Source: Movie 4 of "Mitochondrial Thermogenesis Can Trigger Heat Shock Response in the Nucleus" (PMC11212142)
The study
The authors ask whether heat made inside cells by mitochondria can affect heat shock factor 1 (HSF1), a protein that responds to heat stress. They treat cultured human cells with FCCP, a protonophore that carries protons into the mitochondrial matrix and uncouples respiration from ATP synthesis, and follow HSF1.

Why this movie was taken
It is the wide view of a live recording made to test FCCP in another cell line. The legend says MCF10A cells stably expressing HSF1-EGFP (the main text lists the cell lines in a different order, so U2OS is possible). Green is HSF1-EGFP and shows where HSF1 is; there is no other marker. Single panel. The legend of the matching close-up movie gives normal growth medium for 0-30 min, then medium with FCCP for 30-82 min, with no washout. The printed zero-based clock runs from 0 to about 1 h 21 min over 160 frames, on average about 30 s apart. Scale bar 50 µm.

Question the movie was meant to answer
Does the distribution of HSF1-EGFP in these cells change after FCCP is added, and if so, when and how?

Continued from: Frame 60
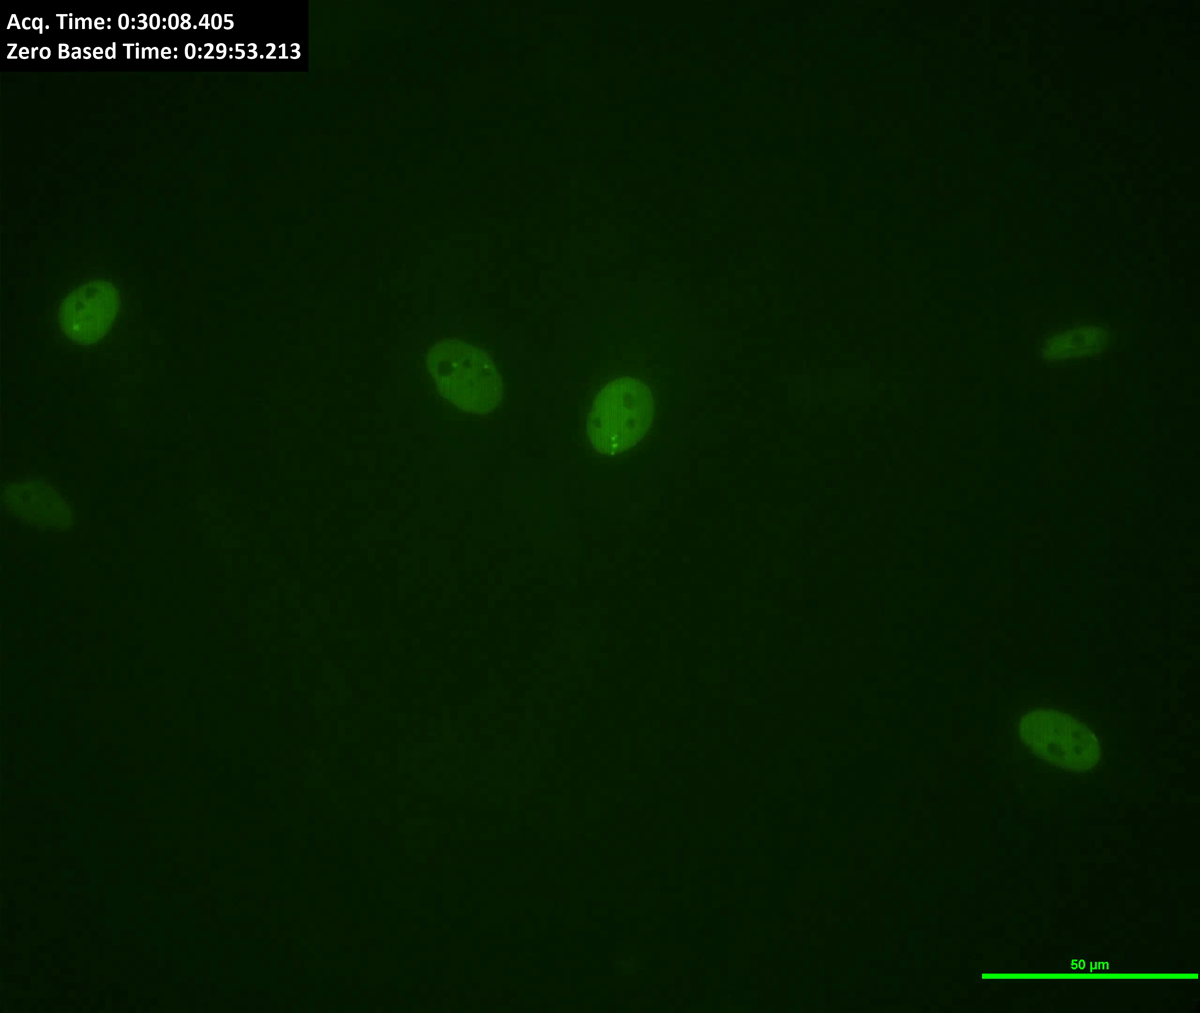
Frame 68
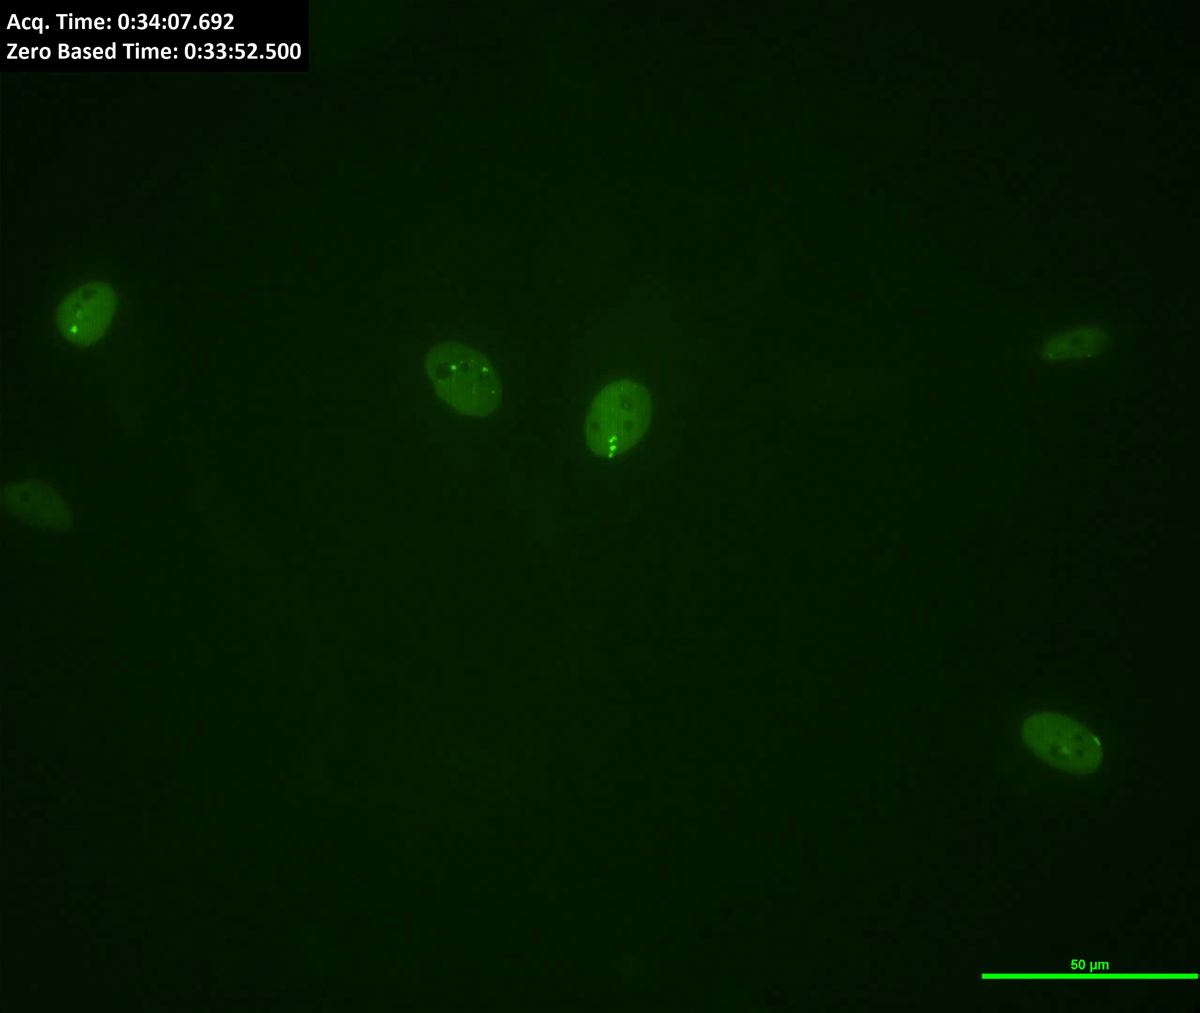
HSF1 is building up at the sites it had already chosen, and more sites and cells are joining. The three foci at the end of the brighter central nucleus, the pair beside its neighbour's nucleoli and the one in the upper left-hand nucleus brighten three- to fourfold in four minutes without changing place. That favours steady loading onto a fixed scaffold, probably satellite III chromatin, over droplets that wander and fuse.

New, weaker foci have appeared beside a nucleolus in the upper left-hand nucleus, near the rim of the dimmer central one and inside the lowest one, whose doubtful rim focus is now definite. The narrow right-hand nucleus shows small points along one edge, so clustering is not limited to the strongest HSF1-EGFP expressers. The dimmest left-hand nucleus still shows none clearly.

The diffuse nucleoplasmic signal has dropped slightly in every nucleus, including the dimmest, which has no foci yet. Recruitment therefore cannot be the whole reason; bleaching, display scaling or acid quenching of EGFP could contribute. Most HSF1 remains diffuse, and none is visibly leaving the nuclei.

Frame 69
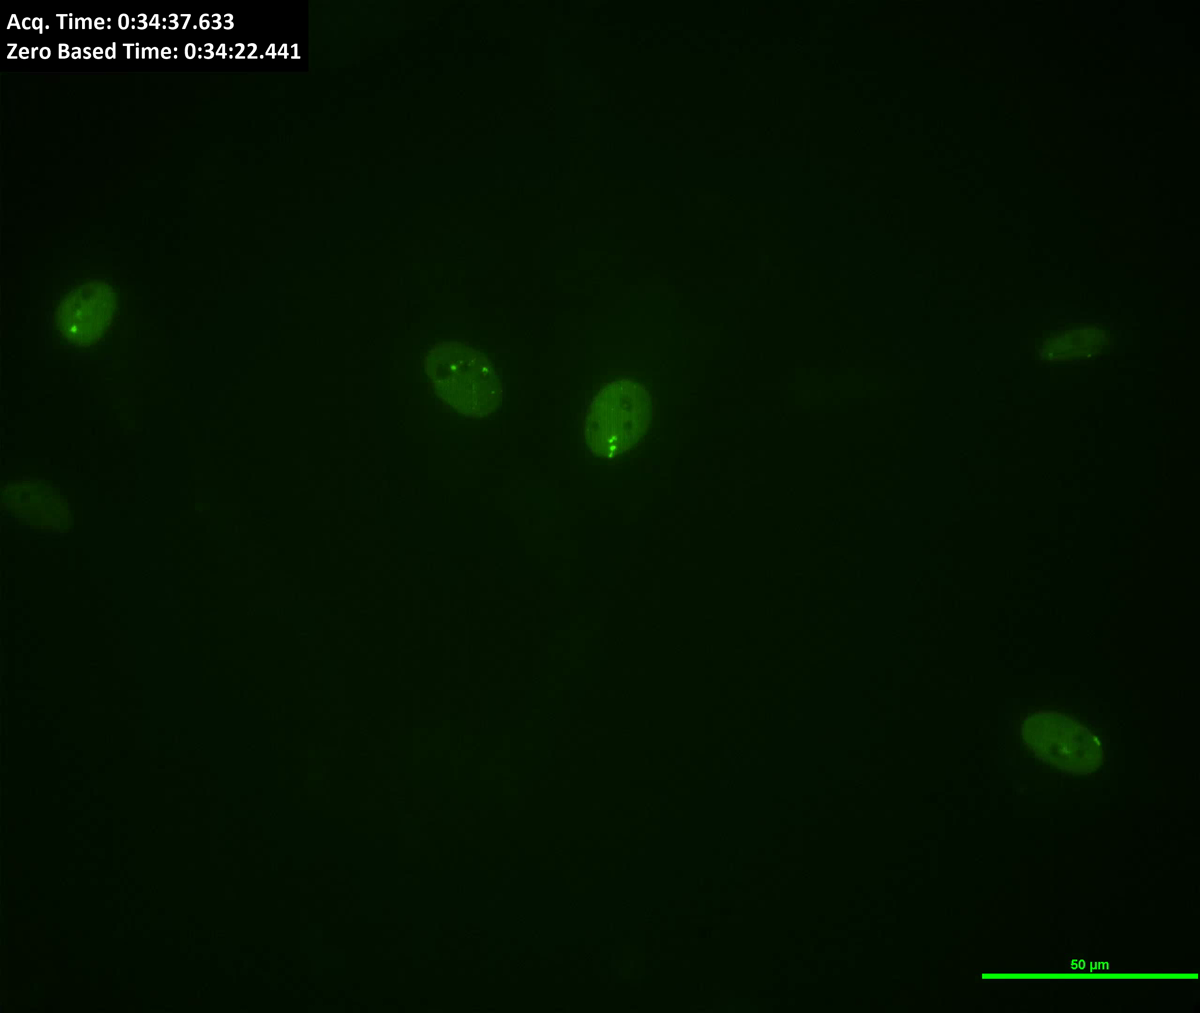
HSF1 kept its sites over these 30 seconds while the foci went on filling. The established foci stay in place in five of the six nuclei: the cluster at one end of the brighter central nucleus, the pair beside its neighbour's nucleoli, and those in the upper left-hand, right-hand and lowest nuclei. None has visibly moved, merged or dissolved. The foci gain roughly a tenth in signal per frame at this stage, so loading takes minutes and is not reversing, as expected if HSF1 is accumulating on fixed chromatin sites. The dimmest left-hand nucleus still has no clear focus.

The background has fallen again across the field, including between cells, while nuclei and foci have hardly dimmed. This is a display or illumination change, so it shows neither loss of cytoplasmic HSF1 nor import into nuclei. A faint line of specks in the dimmer central nucleus looks slightly clearer. It may mark minor HSF1 sites beginning to fill, but it runs along the vertical camera striping and is not yet certain.

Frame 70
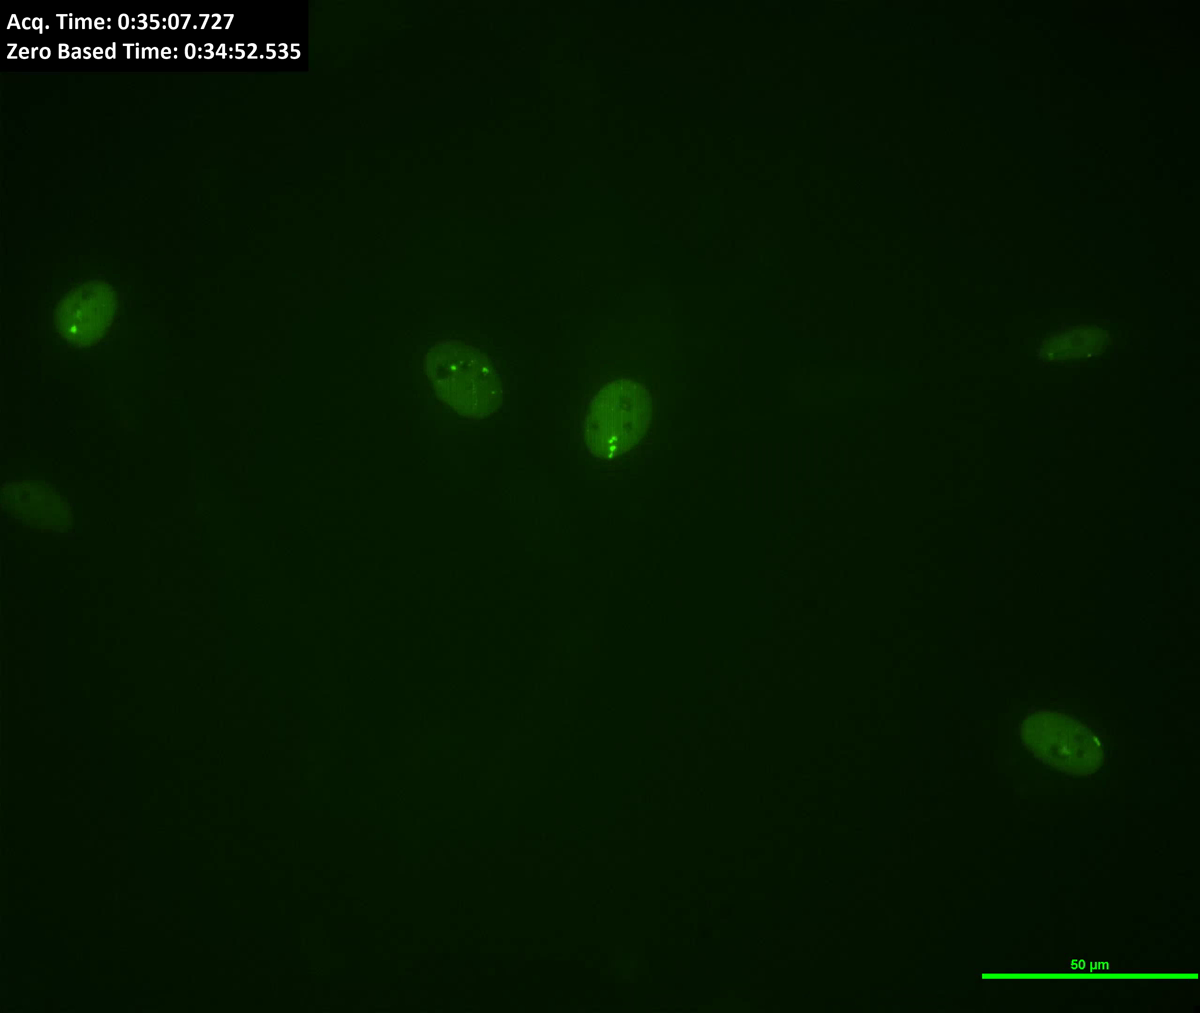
HSF1 kept loading at the same sites for another 30 seconds. The foci in five nuclei stay where they were, with no visible fusion, splitting or loss, and gain a few percent in signal; the dimmest left-hand nucleus still has no clear focus. The cluster in the brighter central nucleus now reads as about four closely spaced points rather than three, but they were already there in the previous frame, so this is not new recruitment. Small, steady gains at fixed places still fit protein held on chromatin sites, probably satellite III repeats.

The background has regained most of its last fall, including between cells, without any shift of the nuclei. Brief dips like this are imaging flicker. The rise near 23 minutes was different: it came with a pause and a shared jump of the nuclei and stayed up for several minutes, so it still fits a medium exchange.

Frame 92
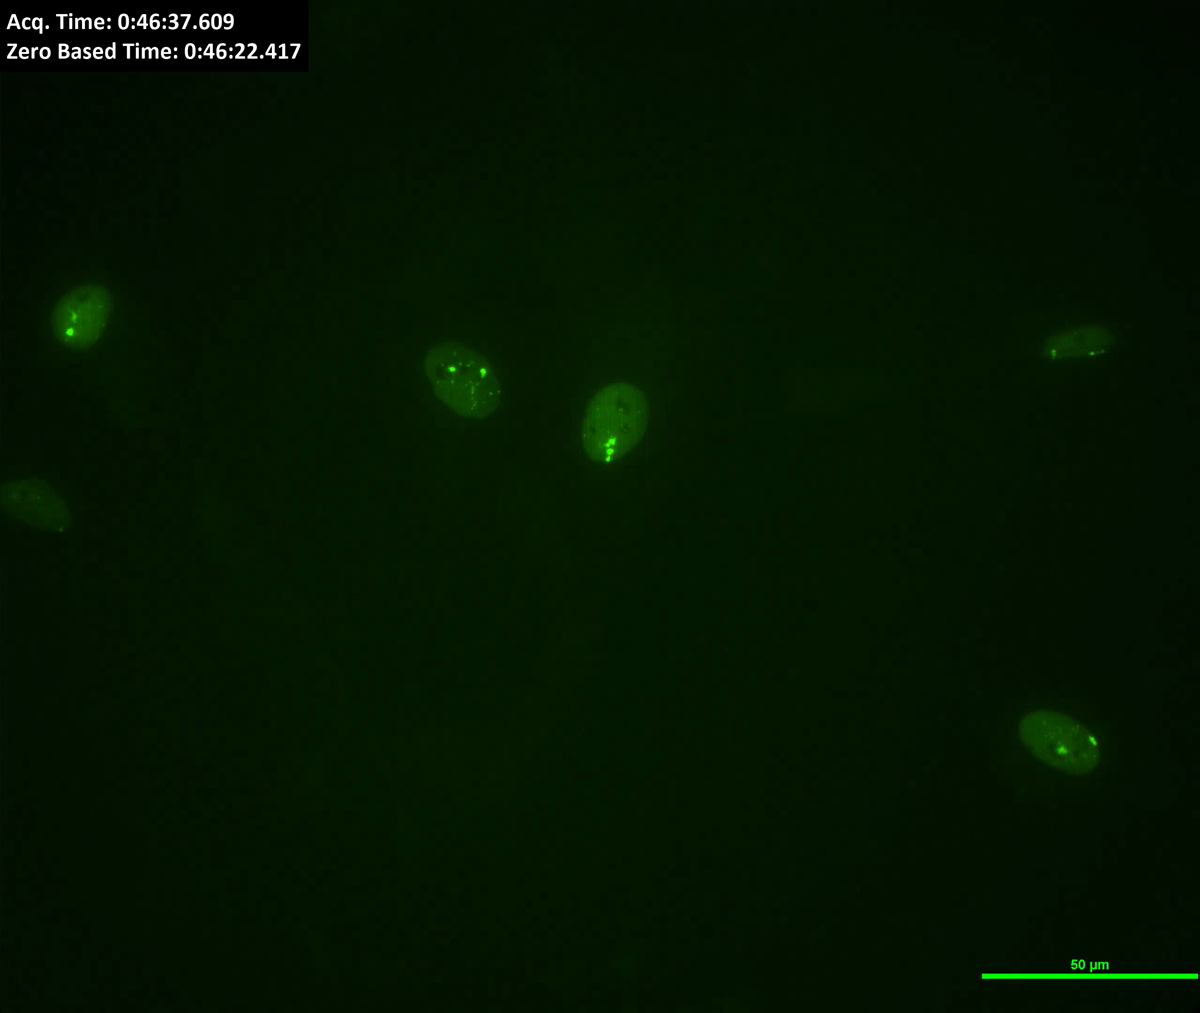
HSF1 is moving further into stress bodies, and the response now reaches all six nuclei. The established foci have grown larger and brighter without changing sites: the cluster in the brighter central nucleus has thickened, the second focus of the upper left-hand nucleus has become a major one, and those in the dimmer central, narrow right-hand and lowest nuclei are stronger. Meanwhile the surrounding nucleoplasm has dimmed by roughly 5-15%. Bleaching or uniform display scaling would not brighten one and dim the other, so the foci report real recruitment.

The dimmest left-hand nucleus gains a small rim focus and a speck near its nucleolus, both first discernible near 38:40 and clearer since. Its low HSF1-EGFP may have delayed detection rather than activation. These foci hold only about 1% of its signal, yet its nucleoplasm dims as much as the others, so bleaching or acid quenching of EGFP probably adds to the dimming. In the dimmer central nucleus, numerous small specks have sharpened and persisted; they may be minor binding sites filling after the strongest ones.

The gradual growth, without reversal, suggests that the activating stress continues.

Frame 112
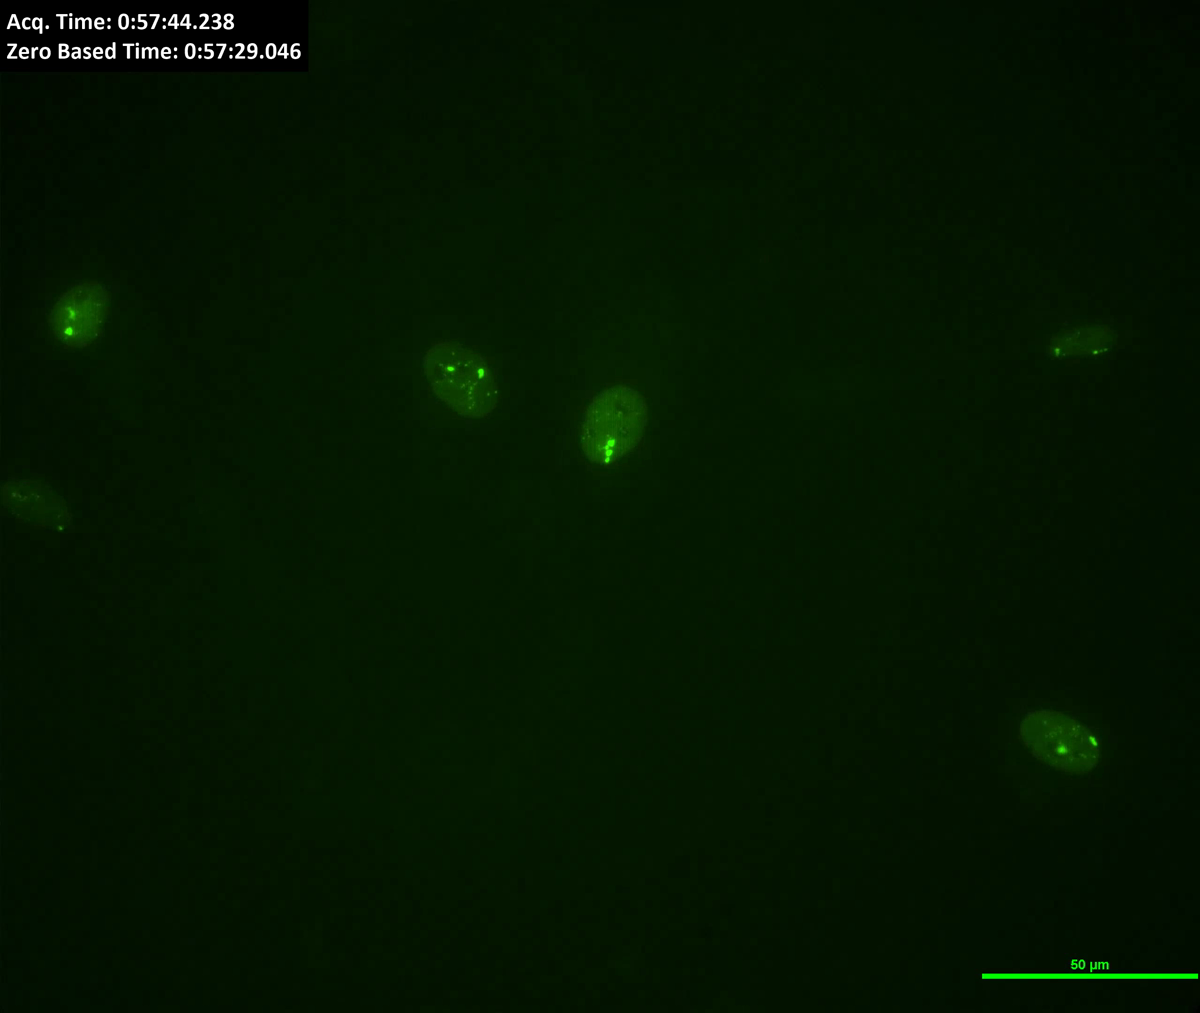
HSF1 is still accumulating, but at very different rates in different cells, while the diffuse pool keeps thinning. The signal in foci rises only about 10-15% in the brighter central nucleus and its neighbour, whose brightest parts may be saturated and hide slow loading, and by about a quarter in the upper left-hand one. It gains about a third in the lowest nucleus and nearly half in the narrow right-hand one, all at the same sites. Around them the nucleoplasm has dimmed gradually in all six, which fits continued recruitment plus bleaching or EGFP quenching.

The clearest newcomer is the dimmest left-hand nucleus: its rim focus has more than doubled, and a row of fine specks beside its nucleolus becomes distinct from about 48 minutes. This cell is therefore responding in the same way, only later or less visibly. Fine specks also stand out better in the lowest and brighter central nuclei, partly because the surrounding signal is lower. They may be weaker satellite repeats or other HSF1-bound sites.

No focus has dissolved roughly 35 minutes after the presumed FCCP addition, so HSF1 shows no visible attenuation, as expected if the stress persists.

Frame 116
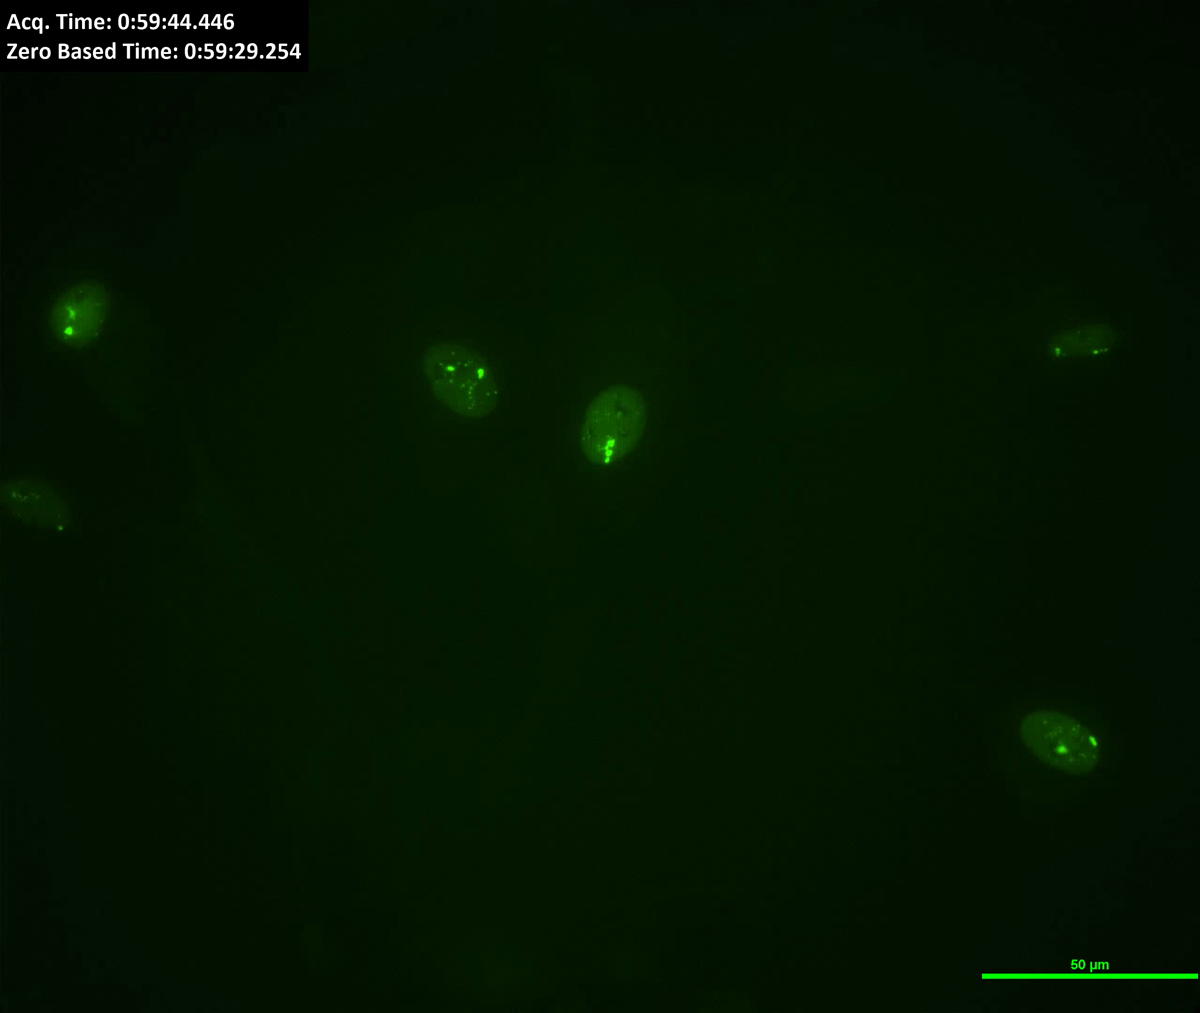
HSF1 is close to a steady distribution in five nuclei over these two minutes, but the dimmest left-hand one is still loading. No stress body visibly forms, merges, moves or dissolves; the large foci in the central, upper left-hand and lowest nuclei keep their sites and shapes, and the fine specks in the dimmer central nucleus persist in the same arrangement. In the dimmest nucleus the row of specks brightens by roughly 40% in place, while its rim focus barely changes. Specks that survive from frame to frame are probably stable binding sites and not brief clusters, although the molecules on them need not stay: in heat-shocked HeLa cells, photobleached stress bodies regain half their HSF1-EGFP in about a minute (PMC3704536). This movie cannot show such exchange.

The nucleoplasm in the brightest nuclei has not dimmed measurably, so any remaining recruitment there is too slow to see at this timescale. The background fell slightly between cells, which says nothing about HSF1. There is still no sign of recovery, as expected if FCCP remains in the medium.

